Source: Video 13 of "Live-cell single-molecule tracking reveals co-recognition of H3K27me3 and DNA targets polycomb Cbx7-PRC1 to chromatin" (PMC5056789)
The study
The authors track single molecules of five Cbx proteins (Cbx2/4/6/7/8, subunits of the Polycomb complex PRC1) in living mouse embryonic stem cells, and use knockout cells and mutant proteins to test what targets them to chromatin.

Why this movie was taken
It is the Cbx8 movie in Eed knockout cells, one of a set covering the five Cbx proteins. Eed is a core subunit of PRC2, the enzyme that makes the histone mark H3K27me3. The cells stably express HaloTag-Cbx8 at a low basal level, sparsely labelled with the dye JF549 (excited at 552 nm; shown here in green). Spots in the nucleus are meant to be single labelled molecules; no nuclear outline is drawn. Single panel, inclined-sheet (HILO) illumination, a 2D projection of 3D motion. Exposures are 30 ms with no gap; the printed clock runs from 0 to 14970 ms over 500 frames. Scale bar 2 µm.

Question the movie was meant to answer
How do individual Cbx8 molecules move in cells lacking Eed, and what share are stationary, slowly moving or fast?

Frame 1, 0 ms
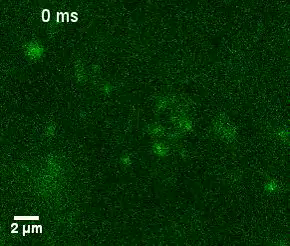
These are living mouse embryonic stem cells, and the actor is Cbx8, a chromatin-reading subunit of PRC1, the Polycomb complex that helps keep developmental genes silent. In the standard model, PRC2 writes H3K27me3 and the Cbx chromodomain docks on it, while the C-terminal box joins Cbx8 to Ring1b and the rest of PRC1. Without Eed, PRC2 cannot maintain that mark, so any lasting binding here would have to rest on other contacts, such as DNA, PRC1 partners or other histone features. The movie asks how much Cbx8 is still held on chromatin, and how much wanders slowly or diffuses freely.

At time zero, sparse HaloTag-Cbx8 appears in two forms. A few compact spots stand out, well separated from one another, and are candidates for molecules that barely moved during the 30 ms exposure. Fainter, broader patches probably come from molecules that moved during the exposure or lay outside the focal plane. The brightest, broadest spot may hold more than one dye. Several dim spots cluster near the centre, perhaps within one nucleus, but the field, over 20 µm wide, could span several unoutlined nuclei. One frame cannot establish binding; that requires a spot to stay put across successive exposures.

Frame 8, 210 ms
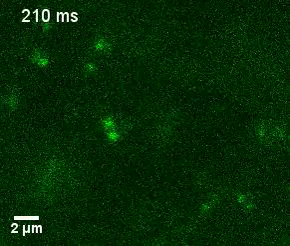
Most visible Cbx8 molecules are exploring the nuclear space rather than staying on chromatin. Every bright compact spot seen at time zero has left its starting site by 210 ms, which argues against long binding for those candidates; only a faint signal at the right edge lies near where it began. The brightest upper one lay nearly 1 µm away after one exposure and was no longer there by 60 ms, and the central cluster broke up just as quickly. Such steps fit diffusion at a few µm²/s, though linking spots is uncertain. Losses could be molecules leaving the thin focal volume, blinking or bleaching.

At least one molecule pauses. Near the right edge a bright spot keeps its position through four successive exposures, 60 to 150 ms, with a possible match about 0.5 µm away at 180 ms: too steady for free diffusion, so probably a brief chromatin contact or slow, confined movement. Curved smears at 180 ms suggest movement during the exposure. The new bright pair left of centre has a similar pair nearby one exposure earlier, so it is probably mobile too. The broad lower-left haze persists throughout, probably out-of-focus fluorescence rather than a bound molecule.

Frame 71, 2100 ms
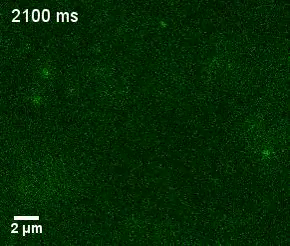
Some Cbx8 does stay on chromatin without Eed, alongside a majority that keeps moving. Near the upper edge, left of centre, one signal is present in essentially every exposure from 540 to about 1900 ms, within about 0.3 µm, sharpening from a diffuse patch to a compact point before it fades and is gone by 1950 ms. A freely diffusing molecule would cross micrometres in that time, so this is most simply one molecule held for well over a second, perhaps through DNA or PRC1 partners, and brought into focus by the drift of its chromatin. Its loss could be release, bleaching or drift out of focus.

Nearer the middle of that edge a fainter spot comes and goes at one site, within roughly 0.1 µm, in 1440–1890 ms and again from 2010 ms; blinking or repeated visits would both fit. Two more dim signals keep their places: one at the bottom of the field from about 1050 to 1710 ms, and one in the upper left from 1890 ms on.

Most brighter spots have no matching partner at later times, as expected for mobile Cbx8. The field now holds fewer, dimmer molecules and the lower-left haze has faded, probably through photobleaching rather than protein loss, so apparent dwell times are lower limits.

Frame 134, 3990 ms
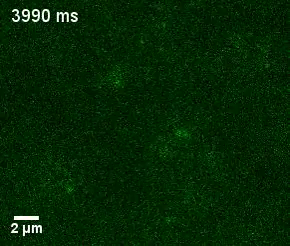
Cbx8 keeps the same mixed behaviour without Eed: most molecules search the nucleus while a few remain at, or return to, fixed chromatin sites. The clearest stay is a dim molecule at the left, which keeps within about 0.1 µm through eleven successive exposures from 3360 to 3660 ms and then vanishes within one exposure, fitting brief binding ended by bleaching or release.

In the upper left, the site already occupied at 2100 ms carries signal in many exposures to 2460 ms and again from 2550 to 2760 ms. It is then essentially empty for about half a second, with only signal near noise before a clear spot returns at 3660 ms. Blinking or rebinding fits that better than one continuously visible molecule. The site near the middle of the upper edge loses its clear spot by about 2310 ms and stays dark for over a second, then regains a spot above noise in most exposures from 3540 to 3990 ms, within about 0.05 µm. That is good evidence for a second stay at the same place, by a recovered dye or a new molecule.

The brighter molecules now near the centre have no secure match at 3660 ms, and one is elongated, suggesting motion during the exposure. Such newcomers probably diffuse in from outside the thin focal sheet, partly replacing those that bleach or leave.

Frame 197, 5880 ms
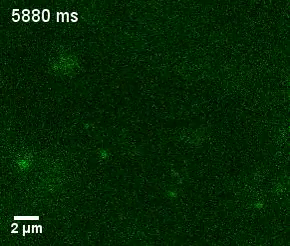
Without Eed, individual Cbx8 molecules still pause on chromatin for most of a second. In the upper left, one spot is present in every exposure from about 4980 to 5790 ms, jittering by only about 0.1 µm with no net spread over the first 200 ms of lag, as expected for a molecule bound to chromatin. By 5880 ms only a broad patch remains there, consistent with release into a slower local search, or with the molecule and its chromatin drifting out of focus. At the right border, well above the middle, a second, brighter molecule stays fixed from 4530 to 5130 ms and then disappears between exposures, although the image edge cuts it off and it can be judged in one direction only.

The site near the middle of the upper edge keeps its signal to about 4110 ms and shows it again at 4320 and 4350 ms, while a neighbour about 0.6 µm away lingers from 4380 to 4650 ms. The later appearances, at 5250 and 5580 ms, last one exposure each, so they could be passing molecules and add little to the case for repeated occupancy.

Most compact spots now in the lower half have no secure match at 5580 ms; one dim one at lower right has held its place since about 5670 ms. Brighter molecules keep arriving and the lower-left haze has returned, so the earlier dimming was not simply irreversible bleaching; exchange with unbleached, out-of-focus molecules probably contributes.

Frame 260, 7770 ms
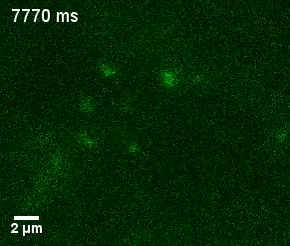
Between freely searching Cbx8 molecules, two are slow enough to follow exposure by exposure without Eed. Right of centre, one stays in view through every exposure from 6510 to 6840 ms while wandering about 0.9 µm. That corresponds to roughly 0.3 µm²/s, far slower than the micrometre steps of free molecules, yet too mobile for stable binding. It could be sampling chromatin with many short contacts, moving with a large complex, or crossing a crowded region.

In the upper left-centre, a bright molecule is held within about 0.4 µm from 7410 to 7650 ms, with faint signal at the same place from 7260 ms. It broadens over the next two exposures, and the site is essentially empty at 7740 ms, which fits a contact of a quarter to half a second ended by release or defocus. The elongated spot nearby at 7770 ms may be the same molecule or a new arrival.

Other compact molecules mostly lack partners at the neighbouring times. The dim lower-right signal present at 5880 ms lasts to about 6090 ms, and the broad patch in the upper left stretches out by 6180 ms and is gone by 6510 ms. At the right edge, faint signal recurs within roughly 0.4 µm, near the noise at first and clearer from about 6700 ms: Cbx8 bound near the focal limit, repeated visits or local background. The site near the middle of the upper edge stays empty, so the case for its preferred occupancy gains no support.

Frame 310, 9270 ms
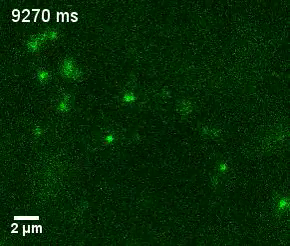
Cbx8 is still mainly searching the nucleus without Eed, and more of it comes into view: at least twice as many molecules are visible at 9270 ms as at 7770 ms, although single exposures fluctuate and the averaged rise is smaller. Over so short a time the gain probably reflects molecules diffusing into the focal sheet or dyes recovering from dark states, rather than new protein or new binding.

The upper-left group appears by 9030 ms, but its members have no secure position match at 9270 ms. That argues against a stable Polycomb cluster on chromatin. Several are elongated or two-lobed, consistent with movement during one exposure, though two neighbouring molecules could look alike.

The upper left-centre candidate from 7770 ms is gone by 8010 ms, so any contact there was short. Near the centre, a spot stays within about 0.3 µm through most exposures from 8250 to 8550 ms and is gone by 8700 ms, with almost no spread over time, so probably a brief hold. At lower right, a bright molecule settles at 9180 ms and is still within about 0.4 µm at 9270 ms, another candidate for contact. The right-edge signal has become steadier, detectable in nearly every exposure since about 9030 ms, but whether it is bound Cbx8 is unproven.

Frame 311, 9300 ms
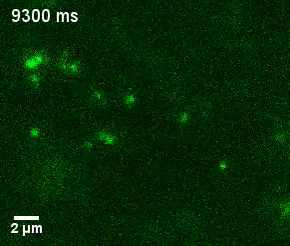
With only one 30 ms exposure between these frames, Cbx8 in Eed knockout cells shows a range of mobilities. Near the centre and in the lower right, two compact molecules stay within about 0.15 µm, close to what localisation error and chromatin jiggle would give. They are candidates for chromatin contact without normal H3K27me3, though a slow diffuser could make one small step too. A molecule at the left shifts about 0.3 µm, and the one below and left of centre keeps a bright end in place but becomes elongated, suggesting partial movement or a neighbour.

Others look freely mobile: the patch right of centre may have moved about 0.8 µm, equivalent to roughly 5 µm²/s if it is the same molecule. The upper-left group rearranges completely, supporting the earlier reading that it is no stable Polycomb cluster. The bright two-lobed signal there is probably two or more molecules passing close together, rather than a new assembly.

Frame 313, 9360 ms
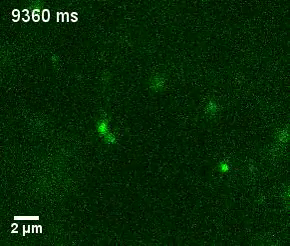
Cbx8 in Eed knockout cells is still mostly mobile, but one contact candidate grows stronger. The lower-right molecule stays within about 0.2 µm through this interval, and ends brighter. Having settled at 9180 ms, it has now kept near one place for about 180 ms, too steady for free diffusion, so it is probably held by contacts that do not need normal H3K27me3. Slow, confined movement remains possible.

The near-centre molecule I paired with it now looks weaker: by 9330 ms nothing remains at its site, and the nearest spot is about 0.8 µm away. The left molecule moves roughly 0.6 µm and then fades out. Below and left of centre, the signal shifts about 0.8 µm, then becomes two-lobed, with one lobe back near its earlier place. That fits local searching or two neighbouring molecules.

The bright upper-left signal compacts, then disappears within one exposure. Several dyes lost together fits departure from focus better than independent bleaching, though simultaneous blinking or bleaching cannot be excluded.

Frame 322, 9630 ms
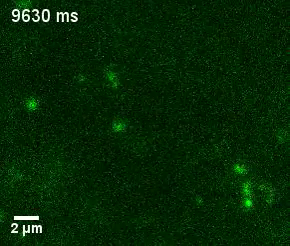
The strongest recent Cbx8 contact candidate ends here. The lower-right molecule creeps about 0.3 µm between 9360 and 9450 ms, and the compact spot is gone by 9480 ms, leaving only a dim, diffuse patch within about a micrometre. Counting from its arrival at 9180 ms, it stayed near one place for ten successive exposures, close to 300 ms, which fits brief chromatin binding or confined movement. A new compact spot lies about 1.6 µm away, so release and fast diffusion is possible, but one molecule leaving or bleaching as another arrives is at least as likely.

At the far left, another Cbx8 molecule lingers, staying within about 0.4 µm from 9540 to 9630 ms while becoming broader. A faint spot in the upper left-centre recurs within about 0.4 µm between 9420 and 9630 ms, though none is clear at 9540 ms. Both could be weakly held without normal H3K27me3, or slowly mobile.

The new lower-right group rearranges within 30 ms, with one molecule shifting only about 0.3 µm. This resembles molecules crossing paths more than a stable Polycomb assembly.

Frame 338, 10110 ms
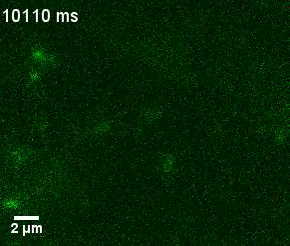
Most Cbx8 in these Eed-null cells is still searching rather than staying bound. The far-left molecule that lingered around 9630 ms is gone from its site by 9720 ms, so any hold there was brief. The lower-right group has dispersed by then too, leaving only a diffuse patch, which supports molecules crossing paths over a Polycomb assembly. The compact molecules seen at 9780, 9870 and 10020 ms have no secure partners at the next sampled times, and those visible now look mostly broad or elongated.

The faint upper left-centre spot is a better contact candidate than before: it stays within about 0.1 µm from 9630 to 9720 ms, is gone at 9750 and 9780 ms, then is back at the same place for one exposure at 9810 ms. With its earlier appearances, it may mark intermittent binding over roughly 400 ms without normal H3K27me3, or a blinking dye.

At the right edge, weak signal stays within about 0.3 µm throughout. Something there is stationary, but a bound molecule near the focal limit and fixed background remain indistinguishable.

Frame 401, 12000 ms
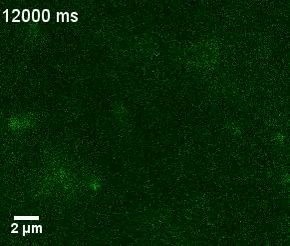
Cbx8 keeps searching without Eed, but one molecule in the upper part of the field, just right of centre, is retained for longer than the brief pauses just before it. It is visible in every exposure from 10560 to 10920 ms, drifting to and fro within less than 1 µm before it vanishes. A free molecule would have left the area many times over, so this one is confined or in slow local search, perhaps making repeated weak contacts with chromatin.

Elsewhere turnover is fast. A group of compact and elongated molecules present in the upper left-centre at 10440 ms is gone by 10740 ms, and the bright molecules at lower right at 10740 and 11040 ms have no secure partners afterwards. At the left, bright molecules occupy nearly the same place at 10740 and 11700 ms, each for a single exposure with nothing in between, so separate visits are likelier than one long hold. From 11820 ms a faint, broad signal lingers left of centre within about 0.5 µm, possibly a molecule held just out of focus.

The right-edge signal recurs within about 0.3 µm in nearly every exposure and is often compact. That favours a small, fixed source over haze. It could be Cbx8 bound through contacts independent of H3K27me3, or several molecules sharing a site, but its persistence also suits a non-Cbx8 fluorescent particle.

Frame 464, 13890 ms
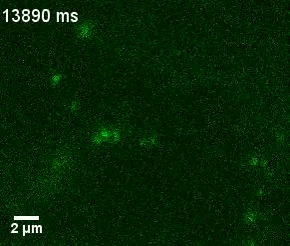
Cbx8 still mostly searches the nucleus without Eed, but one site left of centre in the upper half keeps a molecule for much longer than diffusion allows. The faint signal already there at 12000 ms is detectable in nearly every exposure to about 12600 ms, wandering by no more than about 0.5 µm, and then fades. Signal returns intermittently from 12720 to 12900 ms, and a much brighter molecule holds within about 0.3 µm at the same place from 13260 to 13350 ms. The first episode fits one weakly held or slowly moving molecule just out of focus; the gaps and the brightness change make the later ones look like other molecules stopping at the same place. A favoured binding site or a compartment that slows Cbx8 could explain both.

Lower down, bright spots at 12960 and 13560 ms lie about 0.4 µm apart but last one exposure each, so chance passages are enough to explain them.

At 13890 ms neither site is occupied. The nearby elongated signal spans nearly 2 µm, too far for one molecule to spread plausibly in 30 ms, so it probably contains several mobile molecules. The right-edge source stays fixed in nearly every exposure, dimming only briefly around 13560 ms; constancy alone does not show that it is bound Cbx8.

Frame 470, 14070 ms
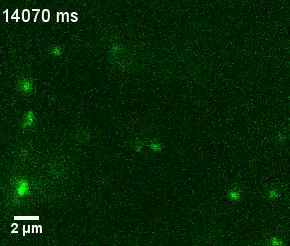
Cbx8 shows a range of holds here, from none to brief pauses, as molecules pass through the focal sheet. In the upper left, one molecule keeps its place within about 0.1 µm from 13950 to 13980 ms, shifts roughly 0.5 µm and blurs by 14010 ms, then broadens into haze. That could be release from a short chromatin contact, or slow motion followed by defocus.

At lower right, a faint spot stays within about 0.2 µm from 13890 to 13950 ms and is gone by 13980 ms. At lower left, a bright molecule appears at 14010 ms and shifts only about 0.3 µm per exposure or less to 14070 ms, ending elongated, so it may be weakly held, perhaps with a second molecule beside it.

The elongated signal left of centre compacts, fades to haze and is gone within 90 ms, consistent with mobile Cbx8 leaving focus. Several molecules appear only at 14070 ms, probably by diffusion into focus. The faint right-edge source stays fixed throughout, its identity still unresolved.

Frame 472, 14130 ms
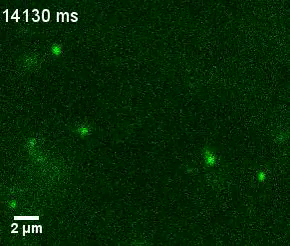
Cbx8 in the Eed-null cells is turning over quickly in the focal sheet, with one molecule apparently pausing. In the upper left, it stays within about 0.2 µm from 14070 to 14130 ms and brightens, which fits short chromatin contact without normal H3K27me3, or confined slow motion. Left of centre, a faint patch sharpens into a compact spot within about 0.3 µm, perhaps a slowly moving or loosely held molecule coming into focus.

Most others look mobile. The central pair is gone after one exposure, and the bright lower-right molecule gives way to a two-lobed smear about 0.8 µm away, then to compact spots too distant to link securely.

The bright lower-left molecule I thought might be weakly held has left its site by 14100 ms. A dim patch about 1.3 µm away then tightens there by 14130 ms, so it may have moved and paused, or another molecule may have arrived. The right-edge source persists unchanged.

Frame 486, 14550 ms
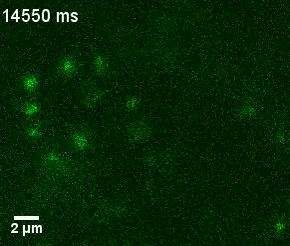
One Cbx8 molecule in these Eed-null cells now looks slowly mobile or confined, rather than freely searching. The left-of-centre signal is present in every exposure from 14130 to 14550 ms, all within about 0.9 µm, with no net spread over time. Free diffusion at a few µm²/s would usually carry it about 2 µm. Weak chromatin contacts that do not need normal H3K27me3, or crowding, could hold it locally. A much brighter point flashes at 14430 ms about 0.5 µm from the broad patch, however, so refocusing or a second visitor cannot be excluded.

At lower right, a brighter molecule makes a cleaner stop: it keeps within about 0.2 µm for four exposures, 14160 to 14250 ms, then is dark for two. A spot about 0.3 µm away at 14340 ms lasts one exposure and could be the same dye after a blink or another molecule passing.

The upper-left molecule's pause ends: it broadens and shifts about 0.6 µm by 14190 ms, then has no secure match. A compact central group at 14340 ms has dispersed by 14400 ms, again suggesting molecules crossing paths.

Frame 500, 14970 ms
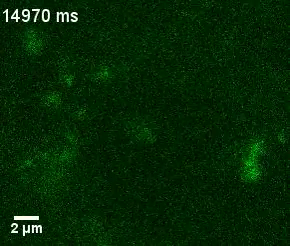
Cbx8 ends the movie much as it began: without Eed, most molecules search the nucleus and a few seem locally held. Left of centre, probably continuing the confined molecule, faint signal stays within roughly 0.4 µm to about 14700 ms. It then becomes much brighter and makes larger steps, up to nearly 1 µm, from 14730 to 14820 ms, and the site is empty at 14850 and 14880 ms. The confined molecule may have come into focus and been released, but a second visitor fits the brightness change at least as well; the signal near there at 14910 and 14940 ms is too far off to link securely.

At lower right, a bright molecule shifts about 1.2 µm, then 0.5 µm, between 14700 and 14820 ms, consistent with diffusion. The final elongated signal there spans about 3 µm, so probably contains several mobile molecules. Two very compact molecules at left at 14910 ms are gone by 14970 ms; the upper of them had kept within about 0.3 µm since 14880 ms, a pause of roughly 60–90 ms.

The right-edge source stays fixed, still unidentified. Overall, brief Cbx8 retention without Eed is well supported for a minority, but measuring the three fractions, and what Eed loss changes, requires many tracks and a wild-type comparison.

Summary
Cbx8 helps PRC1 keep developmental genes silent. In the standard model, its chromodomain docks on H3K27me3, which PRC2 cannot maintain without Eed. In this movie most labelled Cbx8 molecules search the nucleus. Bright compact spots at 0 ms have left their sites by 210 ms, some after about 1 µm in one exposure, and groups near 9300 and 9630 ms disperse within one to a few exposures.

A minority is held, seen exposure by exposure. The longest clear stay is at the upper edge from 540 to about 1900 ms, followed by about 4980–5790 ms in the upper left and 4530–5130 ms at the right border. Shorter stays include 3360–3660 ms at left and 9180–9450 ms at lower right. Between bound and free lie slow or confined molecules: one wanders about 0.9 µm from 6510 to 6840 ms, roughly 0.3 µm²/s, and others are confined to less than about 1 µm at 10560–10920 and 14100–14700 ms. New molecules keep appearing, so exchange with out-of-focus molecules probably offsets bleaching. A small source at the right edge, intermittent early on, is present in nearly every exposure from about 9000 ms to the end; it cannot be told from a fixed particle. Other work shows that the Cbx8 chromodomain also binds DNA, and that chromatin association is reduced but not abolished without methyl-lysine binding (PMC6411926), so DNA or PRC1 contacts could explain the retention. This movie cannot identify them.

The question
Partly. Cbx8 without Eed is mostly mobile, with a minority held for a few tenths of a second to over a second, and a few slow molecules. Fast movement is best shown by 0–210 ms and 9270–9360 ms, holding by 540–1900 and 4980–5790 ms, and slow movement by 6510–6840 ms. Linked the same way, about 8% of spot detections here belong to runs of four or more exposures with steps under about 0.3 µm, leaving out the right-edge source. The figure is about 68% in the study's wild-type Cbx8 movie, 41% in its Ezh2 knockout movie and 79% for histone H2A; shuffling the frames in time leaves 0.2%, 23%, 5% and 30%. Loss of Eed thus goes with far fewer held molecules, as expected if H3K27me3 helps retain Cbx8. In other work, losing H3K27me3 modestly lowered the bound fraction of the canonical PRC1 subunit PCGF2 (PMC7873255). These percentages are not the stationary fraction: each condition is one movie with its own label density, fast molecules blur and leave the thin focal sheet, and blinking or bleaching shortens stays. True fractions need many tracks from many cells fitted to a diffusion model.

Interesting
First, signal returns to one site near the middle of the upper edge (1440–1890, 2010–2310 and 3540–4110 ms), within about 0.1 µm and far more often than chance crossings would give. This could mark a preferred chromatin site. Confidence is moderate for the returns but low for the cause, since a blinking bound dye would look alike; single-exposure signals at 5250 and 5580 ms add little. Test with a simultaneous Ring1b or locus label.

Second, the place left of centre in the upper half holds a faint signal from 11820 to about 12600 ms and a bright molecule at 13260–13350 ms, and another region below it stays occupied from 14100 to 14820 ms. Weak, repeated contacts or trapping in a crowded compartment could do this, partly through successive visitors. Confidence is low to moderate. Test with 3D tracking, and with Cbx8 mutants lacking methyl-lysine, DNA or Ring1b binding.

Third, some bright signals are elongated or two-lobed, and one at upper left vanishes within an exposure around 9330–9360 ms; the final one spans about 3 µm. These could be Cbx8 molecules travelling together, but chance crossings or motion blur are likelier, so confidence is low. Two-colour sparse labelling could test for co-movement, with stroboscopic excitation to reduce blur.

